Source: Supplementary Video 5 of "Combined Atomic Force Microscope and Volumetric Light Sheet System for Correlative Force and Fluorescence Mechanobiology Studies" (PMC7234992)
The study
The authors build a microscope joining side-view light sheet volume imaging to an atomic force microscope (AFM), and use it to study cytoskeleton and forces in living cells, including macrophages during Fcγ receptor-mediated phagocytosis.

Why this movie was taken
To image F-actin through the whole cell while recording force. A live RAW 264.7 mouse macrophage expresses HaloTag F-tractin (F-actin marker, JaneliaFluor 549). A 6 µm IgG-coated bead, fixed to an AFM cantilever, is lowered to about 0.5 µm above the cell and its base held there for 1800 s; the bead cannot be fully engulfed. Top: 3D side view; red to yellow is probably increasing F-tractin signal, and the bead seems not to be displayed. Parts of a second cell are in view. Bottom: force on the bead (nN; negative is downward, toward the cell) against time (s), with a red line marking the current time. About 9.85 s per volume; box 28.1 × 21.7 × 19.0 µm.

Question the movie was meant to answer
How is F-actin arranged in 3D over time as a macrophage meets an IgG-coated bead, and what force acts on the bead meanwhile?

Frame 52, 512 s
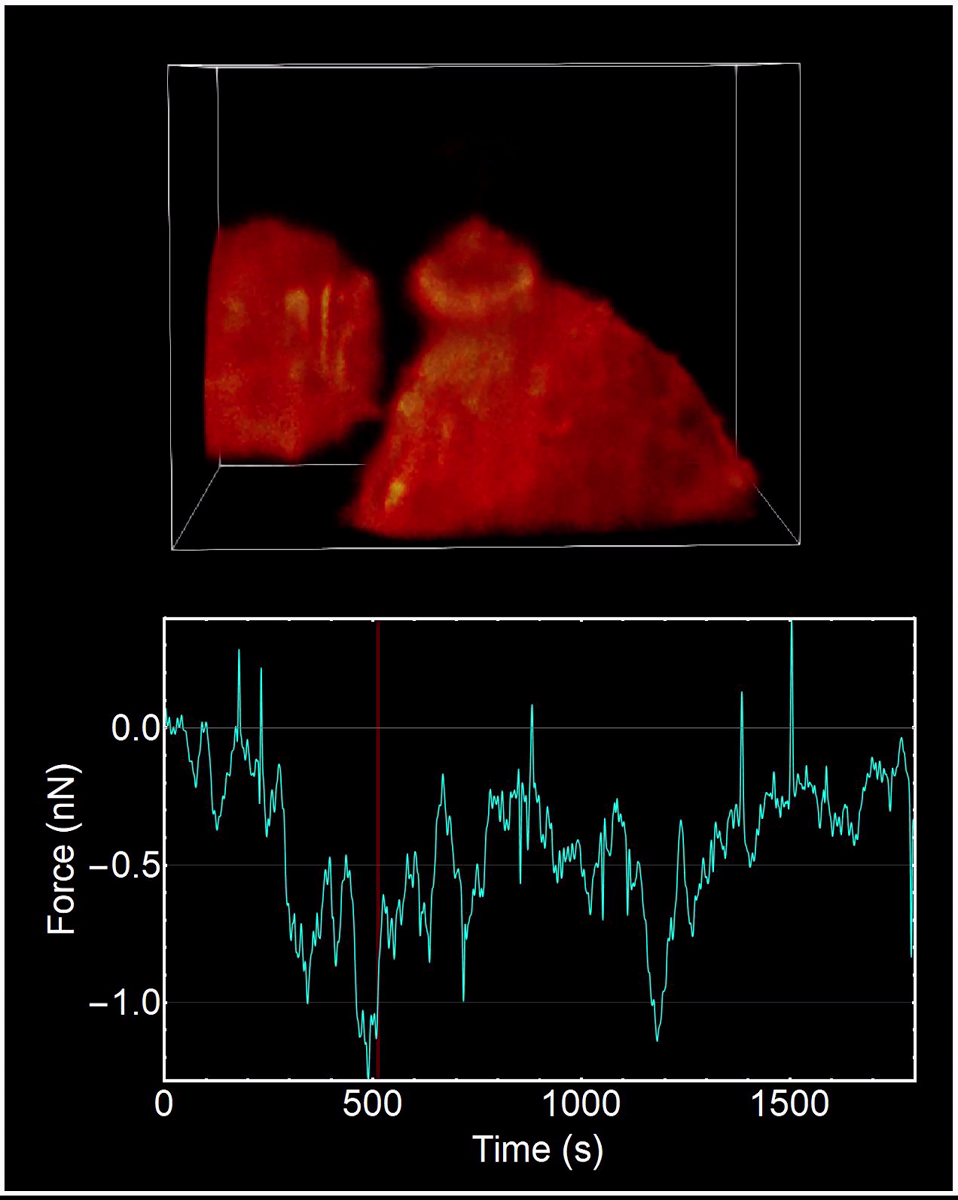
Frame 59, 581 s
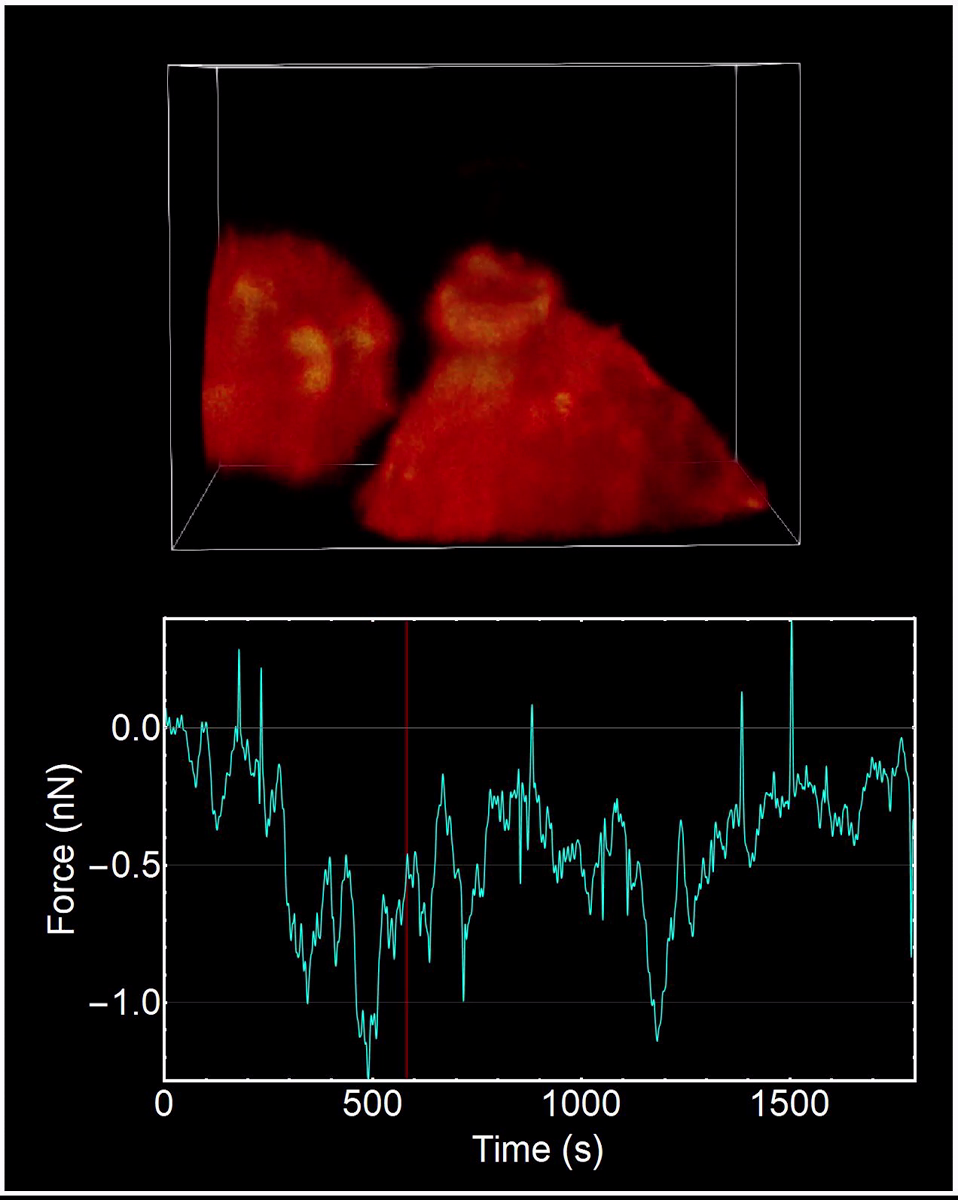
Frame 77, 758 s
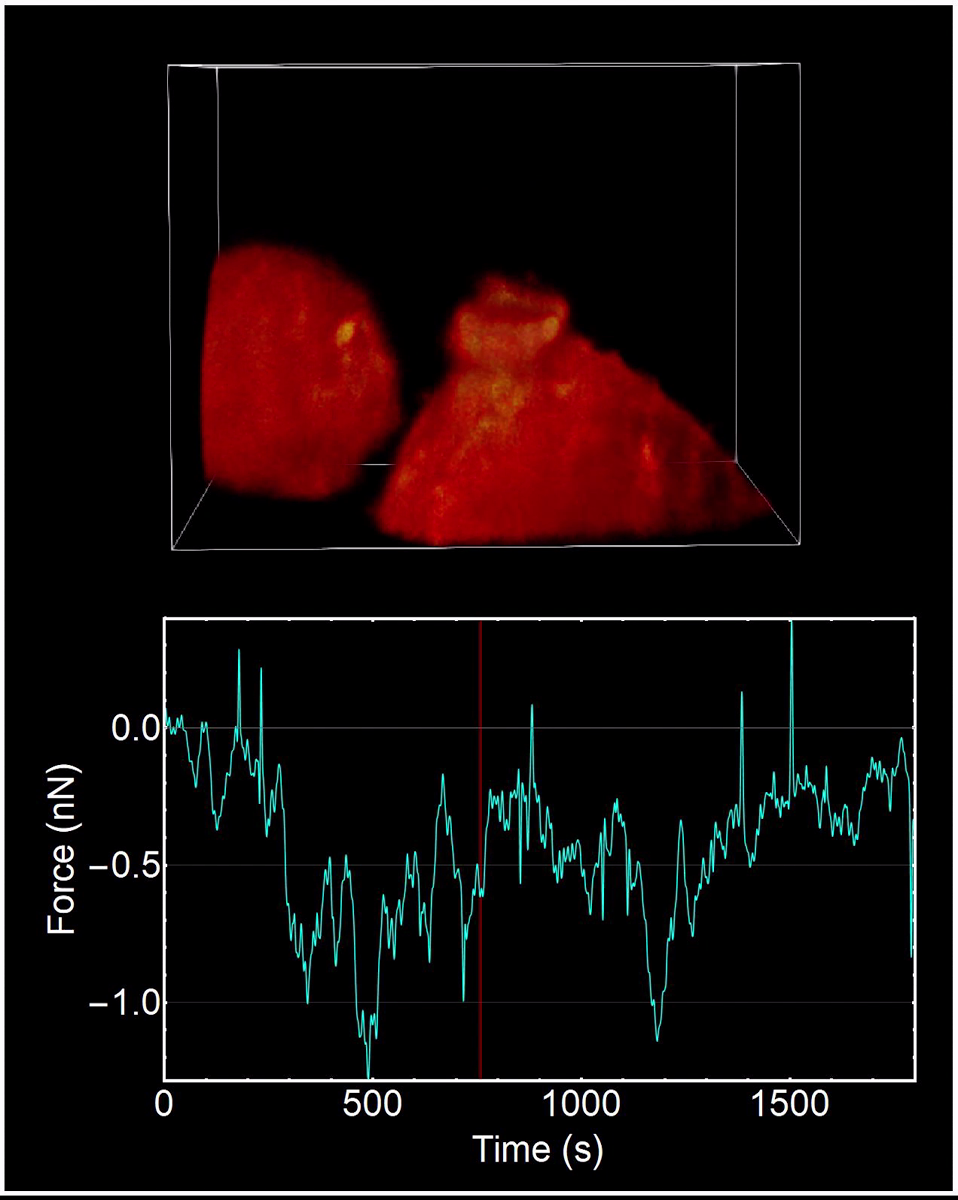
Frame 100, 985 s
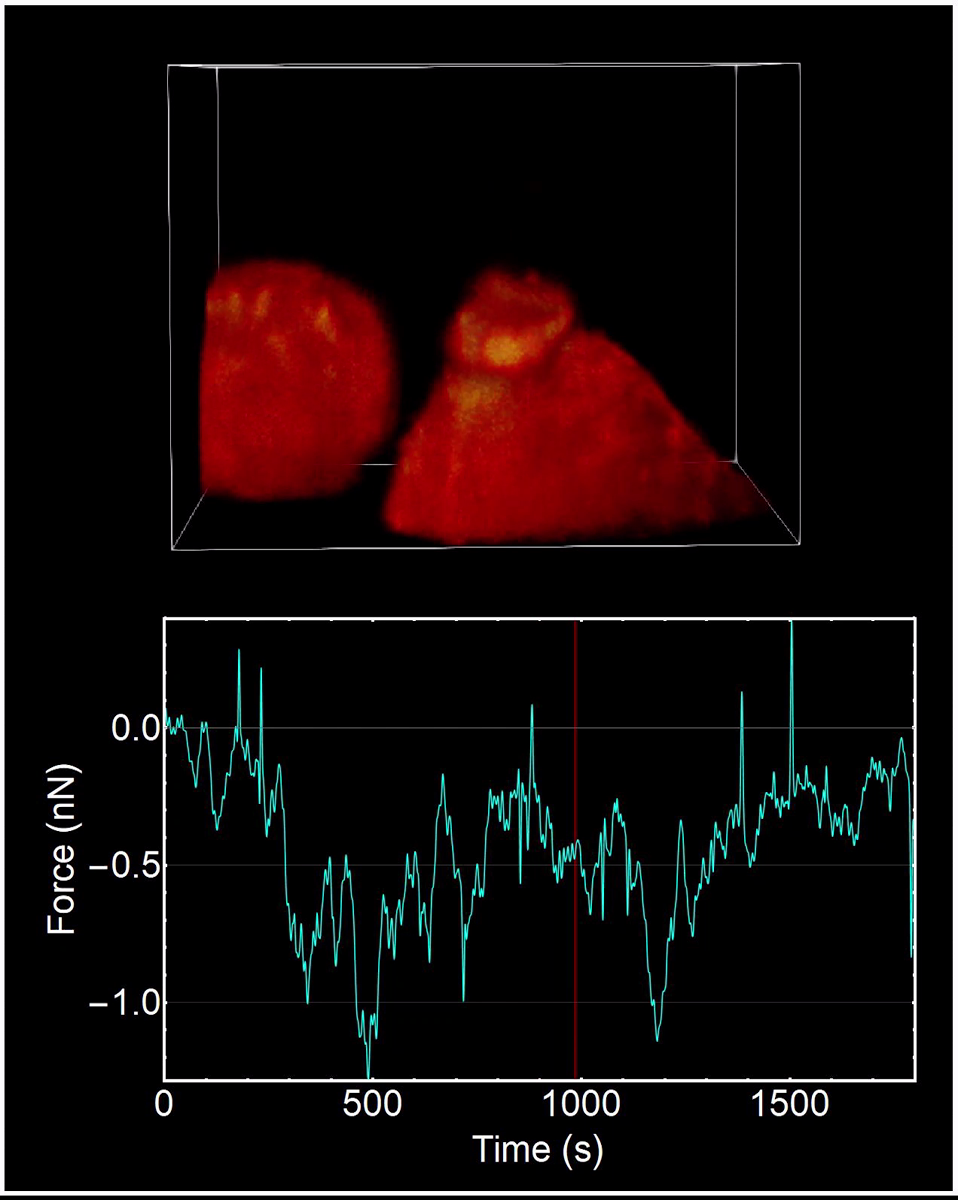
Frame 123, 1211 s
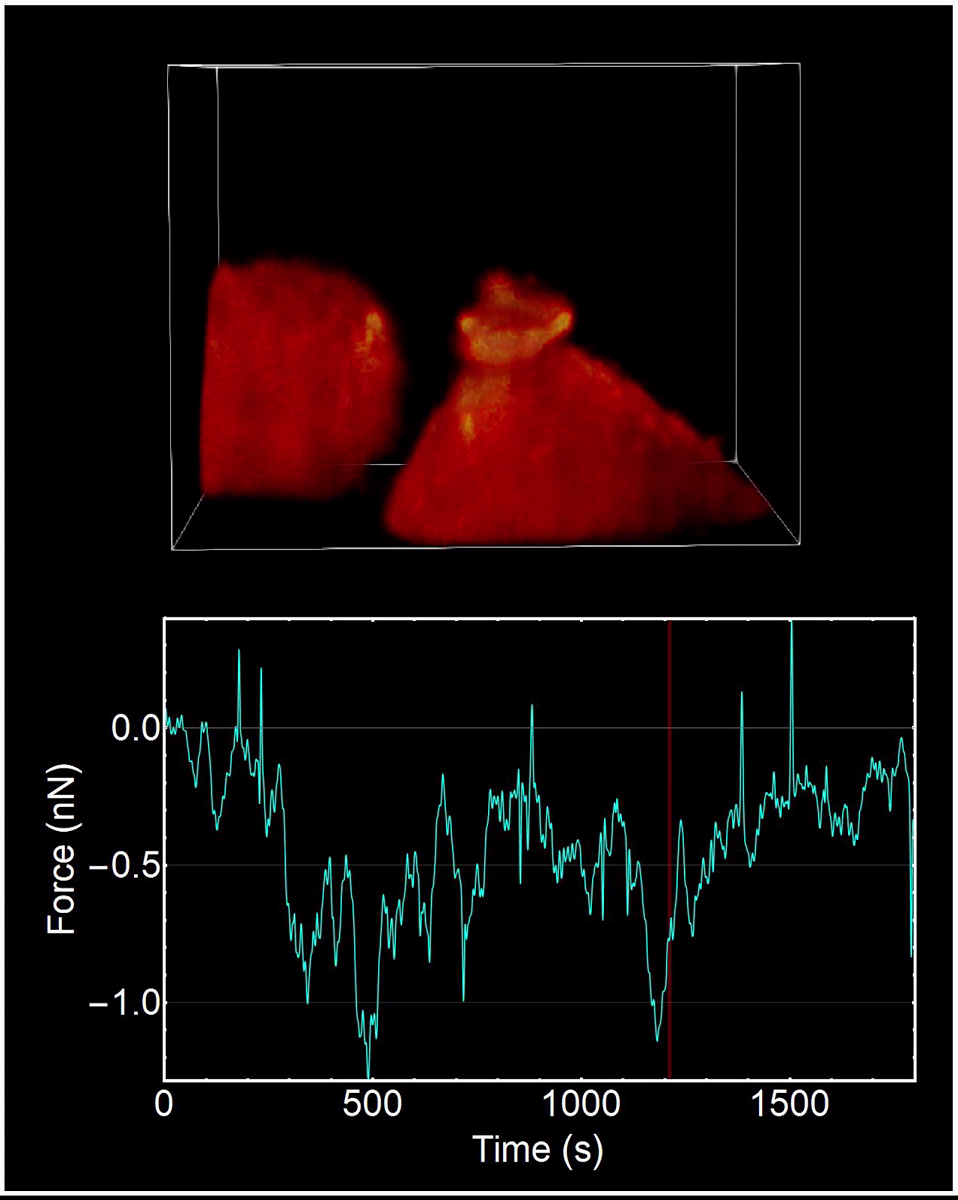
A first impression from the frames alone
The cup loses height in addition to the shared descent: its rim creeps back down, or the cup is slowly slipping off the stalled bead. Seen (estimated from the close-ups): from 463 to 1802 s the neighbour's top and base and this cell's neck all sink by a similar amount, roughly 2 to 2.5 µm. The cup's top sinks by clearly more, roughly 4 µm. The cup therefore shortens from about 5 to about 3.5 µm and narrows slightly, from about 5.5 to 5 µm. The notes attribute most of the sinking to drift, but drift cannot shorten the cup. Force constrains the rest: pull does not grow as the scene descends and is weakest late. So the descent is either pure image or stage drift that carries the bead too, or the bead moved outward relative to the cup while receptors slipped. Inference: a cup that cannot close may regress while its F-actin stays dense, a slow un-engulfing rather than a static stall. Perspective and the far rim's dimming limit the measurement.

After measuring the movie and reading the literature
One side of stalled phagocytic cup slowly lowers
In one macrophage (1 of 1 testable for a lasting loss) holding a bead it could not swallow, the visible actin wall on what appears to be the far side of its cup dropped by about 1.4 µm relative to the near rim; after about 880 s the near rim stayed in place, and whether membrane withdrew or only actin signal was lost is untested.

What cannot be tested comes first: this movie shows F-actin, not membrane, and not the bead, so whether the cup let go of the bead is open. It is one cell.

A macrophage that meets an antibody-coated bead builds an actin-rich cup around it. Here the bead is fixed to a force sensor and cannot be swallowed. The first reader saw the cup shorten and proposed that its rim creeps down or that the cup slips off.

The shortening is there. The far crest falls about 4.2 µm on screen, the near rim 2.9 µm, the neighbour's top and base 2.1-2.6 µm. Crest height above the near rim goes from about 3.0 to 1.6 µm, and the whole cup from about 5.3 to 3.6 µm. Five of five thresholds agree in sign.

Two parts need changing. The shared descent is mostly at 450-750 s and then stops; it goes with a sideways shift of about 2 µm per axis, so it is mostly drift. And after about 880 s the near rim stays within 3 pixels; only the far wall falls, by about 1.1 µm, mainly after 1210 s. Before 760 s the two neighbour references disagree about the near rim, so that period is not decided.

Perspective should open the ring as it sinks, not flatten it (inference). Fading is the serious rival. The cup's peak dims about 40% from above. A strict early threshold still leaves the crest above a lenient late one, but by only 0.45 µm, and the rendering is non-linear. So part of the late fall may be dimming.

Slipping of the whole cup is poorly supported because the near rim holds. Some measurements lean its way: the footprint is up to 10% smaller late, and the near wall shortens by about 0.4 µm. Local loss of a lip, or of actin in a lip that stays attached, fits best; the two cannot be separated. The force correlation disappears after detrending.

A lasting loss is seen in 0 of 2 other cells; one could not be tested. In the other, a lip climbs past the bead's equator, withdraws about 28 degrees and regrows. The paper plots this in Fig 3d without discussing it, and shows the present cell in Fig 5a. Its supplement adds only instrument data. Recession of a whole cup is known in Myo1e/f-deficient RAW cells (PMC13142426), and abrupt release from soft targets in PMC8585483. This is therefore a modest, one-sided, single-cell example of known cup-edge dynamics. The unshown bead channel would settle it.

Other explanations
1. Fading below the display threshold (about 0.25 as main cause; probably a contributor to the rest). For: cup peak in Video 6 falls ~40%; the far wall is dimmer than the near wall; at the low thresholds the edge softens late (thr 40 to 120: 9-10 px early, 15 px late). Against: strict early threshold (140) still gives a crest 9 px above the lenient late one (40); after 880 s the neighbour's edges close by ~13 px in total over two edges, against 26 px at the one crest edge. The render is non-linear and the neighbour's bleaching is not measured in raw data, so this is not excluded.
2. F-actin cleared from the lobe while membrane stays on the bead: inside the best explanation, about as likely as withdrawal, not testable here.
3. Whole cup slipping off the bead, the reader's slow un-engulfing (about 0.1). Against: near rim steady after 880 s. For: footprint up to ~10% smaller late, near wall's base rises slightly, pull weakest late, near rim 12 px closer to the neighbour's base. A bead moving outward relative to the cup is untested.
4. Pure drift or perspective (<0.05 for the shortening; the likely cause of most of the shared descent).
Force link: rho -0.55 raw (no circular shift matched it, but both series trend); detrended rho -0.17, p 0.31. No coupling shown.

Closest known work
Nearest: PMC13142426 (opened; Paul et al., bioRxiv 2026): RAW 264.7 Myo1e/f double knockouts on IgG-coated soft beads; the cup 'receded, and the cell reattempted engulfment', with falling fractional engulfment plotted in Fig 5C, described as not observed in WT. Same: FcR cup recession with F-actin imaging. Differs: mutant cells, free deformable beads, whole-cup recession measured on the bead. Left as new: only a one-sided, lasting loss of F-actin height in one cell without that knockout on a clamped bead, and that is not shown to be un-engulfing.
PMC8585483 (opened; eLife 2021): RAW cells fail engulfment, squeeze, or release targets abruptly. Differs: sudden, mostly on soft targets.
PMC2991294 (opened; zipper model): stalling around half-engulfment; fluctuations away from the particle may retract. No slow regression found in the passages read.
PMC7234992 (source, opened): Fig 3d plots reversible rim movement in another cell.

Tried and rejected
Neck and horn tracking by left-edge contour: failed in many frames, not used. Force coupling: vanishes after detrending. The cell's own base as reference: it reaches the box floor and appears clipped. Far-wall peak tracking: merges with the interior valley after ~1300 s, so crest edges were used. Bead position in this movie: no bead signal, not testable.

